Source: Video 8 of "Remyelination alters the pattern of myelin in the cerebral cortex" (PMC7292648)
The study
The authors use repeated two-photon imaging through a cranial window over the somatosensory cortex of living, anaesthetised adult mice to follow oligodendrocytes and individual myelin sheaths before, during and after feeding cuprizone, a copper chelator used to induce demyelination.

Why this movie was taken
It is one example region used to classify the fate of individual sheaths. The mouse is Mobp-EGFP: EGFP (shown white/grey) labels oligodendrocyte cell bodies, their processes and myelin sheaths; axons are not labelled. It received cuprizone chow for 3 weeks, then normal chow for 5 weeks (recovery). Frames are maximum intensity projections of one region at successive sessions, in a single panel with the time point printed at top left. Magenta is the authors' tracing of a sheath at baseline; green is their tracing of a sheath at 5 weeks recovery. At some time points only a traced sheath is displayed rather than the whole field. Sessions are days apart and not evenly spaced. Scale bar 15 µm.

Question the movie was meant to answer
How do individual myelin sheaths in this region compare before cuprizone and through recovery?

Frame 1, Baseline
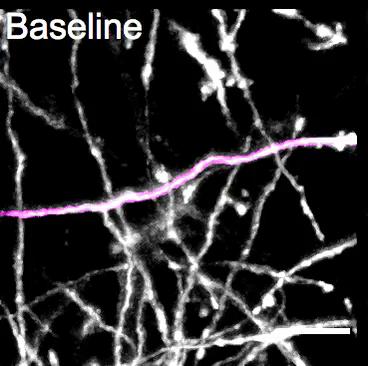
Mature oligodendrocytes are maintaining a sparse network of myelin in adult somatosensory cortex, and this frame records it before the cuprizone challenge. Each oligodendrocyte sends out thin processes that wrap separate axon segments in compacted membrane, which speeds conduction and supports the axon metabolically. Mobp-EGFP fills the cells' cytoplasm, so a sheath appears as a solid or double line along an axon that is itself invisible; dark space may therefore hold bare axons, other cells or dendrites.

The network looks intact. Sheaths are mostly continuous and smooth, and they cross in several directions. The traced one runs across the whole field, about 77 µm, transverse to many of its neighbours. Some sheaths end within the field in bright knobs, probably cytoplasm-rich paranodal loops, although a sheath leaving the imaged depth would also seem to stop. A faint, hazy body with converging processes below the traced sheath may be an oligodendrocyte soma, but this projection cannot show which sheaths it owns.

In other work, cuprizone kills many mature oligodendrocytes, and surviving precursors later make new ones. The experiment asks whether each sheath survives, is lost for good, or is replaced at the same place on its axon, and whether sheaths appear where none existed.

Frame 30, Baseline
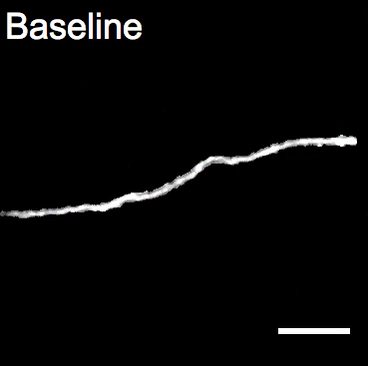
The tissue has not changed: this is still the baseline session, and the neighbouring sheaths have been masked out, not lost. With them removed, the one followed sheath shows an oligodendrocyte maintaining continuous myelin along a single, gently bending axon. Its EGFP signal has no dark gap that would mark a node of Ranvier, so this stretch is probably one internode, although a node narrower than the resolution, or one hidden by bright paranodes, could be missed.

The 77 µm it spans is a minimum because it reaches both edges of the field. It dims at one end, probably as it leaves the imaged depth, and is brighter and lumpier at the other, perhaps from extra cytoplasm near a paranode. The axon's path, bends included, gives a reference for judging whether later myelin occupies the same place.

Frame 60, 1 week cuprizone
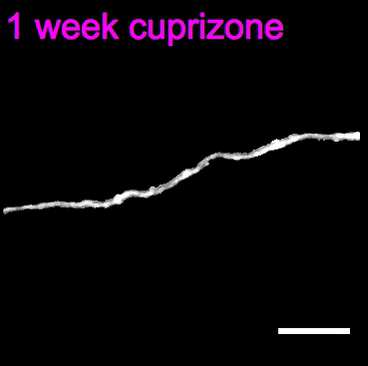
The oligodendrocyte is still maintaining this sheath after one week of cuprizone. EGFP runs unbroken along the same bends as at baseline, with no gap and no measurable shortening; the whole path is slightly displaced, as expected from realigning tissue between sessions, so neither end has retracted. Continued labelling suggests the sheath is still connected to a living cell, although its soma is not shown.

The signal is less even: a few brighter, thicker patches now alternate with thinner, dimmer stretches, most clearly on either side of the central bend. These could be cytoplasm pooling in an early-stressed sheath, but differences in imaging depth or masking, or fragments of crossing sheaths, could produce the same pattern, so one session does not establish injury.

In other work, some oligodendrocytes begin dying within days of starting cuprizone, but myelin destabilises and is lost only from about the second or third week (PMC9077942). An intact sheath now therefore does not predict survival.

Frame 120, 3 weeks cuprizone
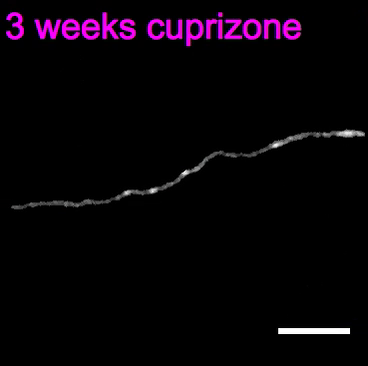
The oligodendrocyte still maintains this internode after three weeks of cuprizone, but the sheath is probably deteriorating. Its EGFP signal has fallen stepwise across the one-, two- and three-week sessions to about half the baseline level, and its apparent width has dropped from about 1.8 to 1.2 µm, while it remains traceable along the same bends. There is no clear break, and both ends keep their distance from the central bend to within about 1 µm, so the sheath is fading along its length rather than retracting from an end.

Fading could mean the stressed cell is making less reporter or losing cytoplasm from the sheath, before or alongside myelin breakdown. A cloudier window or deeper imaging would also dim it and narrow its apparent width, and the masked neighbours cannot serve as a control here. A second sheath followed in this same region in another movie fades too, mainly between two and three weeks, so the fading is shared, whether through common injury or common imaging conditions.

Several bright patches persist at nearly the same positions, which makes chance masking less likely, but they could be local swellings or overlapping sheaths. In other work, oligodendrocyte loss continues after cuprizone stops, so this sheath's fate remains open.

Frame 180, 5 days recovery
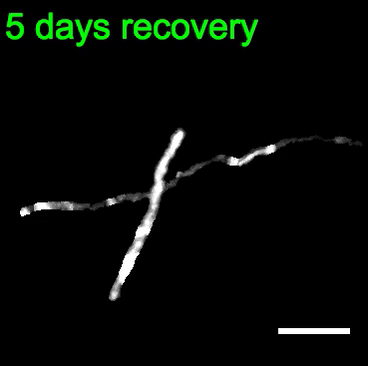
Myelin loss and new myelin formation now appear to overlap. The old sheath keeps deteriorating after cuprizone is withdrawn: it was dimmer by 3 days of recovery, and by 5 days much of it is a thin, faint trace along the same path, with its formerly bright end nearly gone. Its oligodendrocyte is probably dying or failing to maintain it.

A second sheath, about 39 µm long, now crosses it, much brighter and thicker. It runs along a different course, so it probably wraps a different axon and is not repairing the old sheath's axon. A precursor that has recently matured and switched on Mobp-EGFP could have made it, though no parent cell is shown. Because other structures were masked at earlier sessions, these frames cannot date its appearance, but another axon in this same region, followed in a separate movie, has no sheath displayed at 3 days and a bright new one by 5 days, so fresh myelination in this interval is plausible.

Short, abruptly bounded bright stretches on the old sheath sit where it was dim before. They could be pooled cytoplasm, but overlapping bright neighbours caught in the mask are likelier than recovery.

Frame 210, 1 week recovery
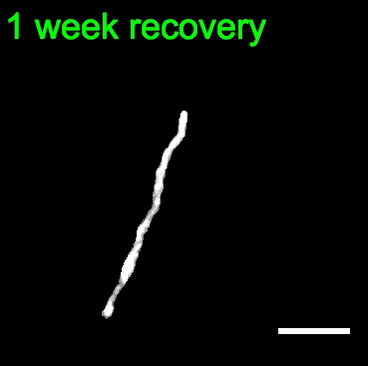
The new sheath is still growing, which supports its being recent myelin from a newly matured oligodendrocyte rather than an older survivor. In about two days it lengthens from about 39 to 46 µm. Its thick swelling and the bends around the old crossing point hold position while each end moves outward by about 4 µm, so this is extension at both tips, not tissue drift. One tip has turned through a fresh bend, probably following its unlabelled axon. In other work on mouse cortex, new sheaths reach their final length soon after myelination starts (PMC7525521), so active growth points to a young sheath. The sheath also looks narrower, perhaps as cytoplasm spreads or is squeezed out during compaction, though focus or masking could contribute. The persistent swelling may be a cytoplasmic pocket.

The old sheath is no longer displayed. After its stepwise fading, degeneration is the likeliest explanation, but masking means this frame alone cannot prove loss. Its axon may remain, unmyelinated here; no replacement is shown along its path.

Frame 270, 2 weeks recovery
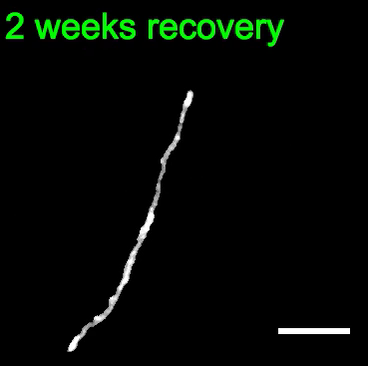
The new oligodendrocyte's sheath is still lengthening, but growth is slowing as the internode matures. It goes from about 46 to 57 µm by 10 days of recovery, then only to about 60 µm by two weeks, so the rate falls from roughly 3.5 to 1 µm per day. Extension is uneven: measured from the retained bends, one end gains about 9 µm and follows a newly covered curve of the axon, while the other gains about 5 µm. The slower end may be nearing another sheath or a future node, but hidden neighbours leave this untested.

The sheath also thins and dims along its middle while both tips stay bright, consistent with cytoplasm leaving compacting myelin and remaining in paranodal loops. Depth or masking could contribute. The earlier swelling has largely flattened, suggesting a transient cytoplasmic pocket rather than a fixed feature. The smooth, continuous growth argues against degeneration as the cause of the dimming.

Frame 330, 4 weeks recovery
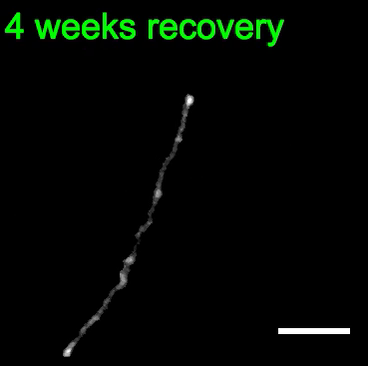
The new sheath has stopped lengthening as far as the field shows and appears to have settled at its final internode length. It stays within about 2 µm of 60 µm from two through three to four weeks of recovery, and both tips hold their positions, so the oligodendrocyte is maintaining this sheath rather than extending or retracting it. Each tip carries a bright bulb, as expected of a paranode, although the lower one lies close to the edge of the imaged field, so some growth beyond it could be hidden.

EGFP falls sharply along the middle by three weeks and somewhat further by four, while the ends remain brightest. This fits cytoplasm leaving compacted myelin but staying in paranodal loops, perhaps with lower reporter production as the cell matures; imaging depth could contribute. Two enlargements near the middle keep their places from three to four weeks and stand out more, probably as cytoplasmic pockets, beside a very thin but still traceable stretch. Early degeneration is possible, but the stable ends argue against it.

Because a sheath can dim this much without shortening, fading alone is weak evidence that the old sheath degenerated.

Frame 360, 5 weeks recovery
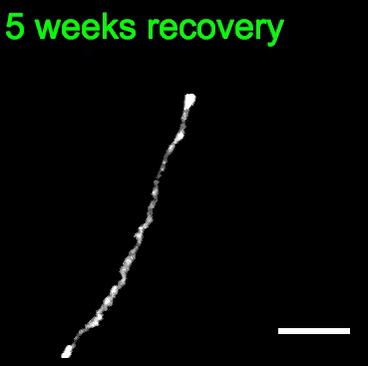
The oligodendrocyte is still maintaining its new internode at five weeks of recovery. The visible sheath remains about 60 µm long, with both tips and the main bends essentially in place, so it has held that length for roughly three weeks. The very thin stretch seen last week is now clearly continuous, which further weakens the case for early degeneration.

EGFP looks about twice as bright along the whole sheath, but this is most likely a display change and not a gain of reporter: in another movie of this same region and session, a neighbouring new sheath is shown at about half the brightness it has on this movie's scale. With that allowed for, the sheath is about as dim as at four weeks, so its earlier dimming was probably not reversed. That leaves loss of cytoplasm during compaction, or lower reporter production in a maturing cell, as reasonable explanations, though a slowly clouding window would look similar. The middle enlargements stand out less and brighter beads line the stretch toward the lower tip, so cytoplasm may have shifted within the sheath.

The displayed outcome is a stable sheath on a different course, with no replacement shown along the baseline sheath's path. New myelin has therefore probably changed the local pattern rather than simply restored it.

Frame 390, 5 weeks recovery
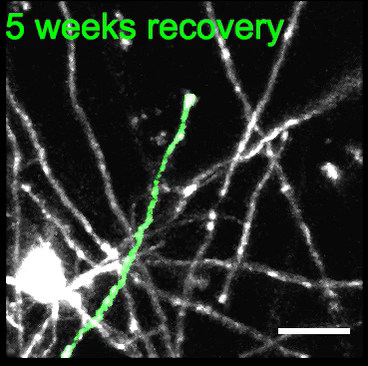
The tissue has not changed since the last view; unmasking the same session shows that the new sheath belongs to a well-populated myelin network. Smooth sheaths cross in several directions, some ending in bright knobs that are probably paranodes.

A very bright oligodendrocyte, its soma about 10 µm across, sends thick processes outward, and one meets the middle of the traced sheath, where finer branches fan out. This cell is a candidate parent, but a projection cannot separate contact from overlap. The baseline field was nearly dark where this soma now sits and held only a faint, hazy body elsewhere, so the cell may have been generated during recovery, though a survivor shifted in depth is possible.

The sheath's lower end meets the field edge, so 60 µm is a minimum. Its bright terminal bulb has stayed near that place since two weeks, so the true end is probably close by, but only the upper end is fully in view. Along the baseline sheath's old path there is no continuous sheath: its former left part is bare apart from crossings, and near its former right half one sheath climbs away on a different course. That axon, if it survives, is probably unmyelinated here, unless new myelin lies outside the imaged depth.

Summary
Oligodendrocytes wrap separate axon segments in myelin, and Mobp-EGFP reports those cells and their sheaths. At baseline, one sheath ran continuously for at least 77 µm. It kept its path through three weeks of cuprizone but dimmed to about half and thinned. By 5 days of recovery it was a faint trace, and it was not displayed afterward. Its oligodendrocyte probably died or stopped maintaining it, although neither the cell nor its death was seen.

By 5 days of recovery, a second sheath about 39 µm long was visible on a crossing course. It reached about 46 µm at 1 week, 57 µm at 10 days and 60 µm at 2 weeks, then held its visible length to 5 weeks. Its lower end reaches the field edge, so 60 µm is a minimum and only the upper end is fully in view. It dimmed to less than half by 4 weeks without shortening, so dimming alone is weak evidence of myelin loss. Its apparent recovery at 5 weeks is most likely a change of display.

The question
The movie answers partly, and fairly clearly for the two traced sheaths. The baseline sheath was probably lost and not replaced: comparing the full baseline and 5-week fields, no continuous sheath follows its old path. The one myelinated segment near its former right half climbs on a different course, and its lower part matches a thin neighbour already present at baseline. The recovery sheath is probably novel, because no continuous baseline sheath follows its route. The frames from 1 week of cuprizone through 5 days of recovery show the decline, and those from 5 days through 5 weeks of recovery show growth and persistence. Masking hides when each change began, axons are unlabelled, and two sheaths cannot give regional proportions.

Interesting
1. Several neighbouring sheaths follow closely matching paths at baseline and 5 weeks, including a long one on the left and two crossing on the right. A match need not mean survival: another movie of this same region follows one of the crossing pair, which is not displayed at 3 days of recovery and is replaced on the same course by 5 days, at about 39 µm instead of 55 µm. So neighbouring axons had different outcomes within tens of micrometres. Whether the other matches survived or were rebuilt is open; unmasked intermediate sessions traced to their somata would show it.

2. The bright 5-week soma occupies a spot with almost no signal at baseline, and its branches fan out roughly 10 µm from where a hazy baseline body lay. A new cell may be reusing axons around a lost one. I am moderately confident it is new, but unsure it made the traced sheath. Precursor fate mapping and three-dimensional tracing would test both.

3. The upper tip stopped with no sheath visibly aligned beyond it, which weakens the idea that a neighbour blocked growth. The replacement sheath in the other movie, with both ends inside the field, also stopped by about 10 days, so the plateau is probably not an effect of the field edge. Axonal cues or the cell's own maturation may set the limit; in other work, new cortical sheaths reach final length soon after they form (PMC7525521). This is tentative, because a neighbour could lie outside the imaged depth. Labelling axons and nodal proteins such as Caspr, with finer time sampling, would test it.

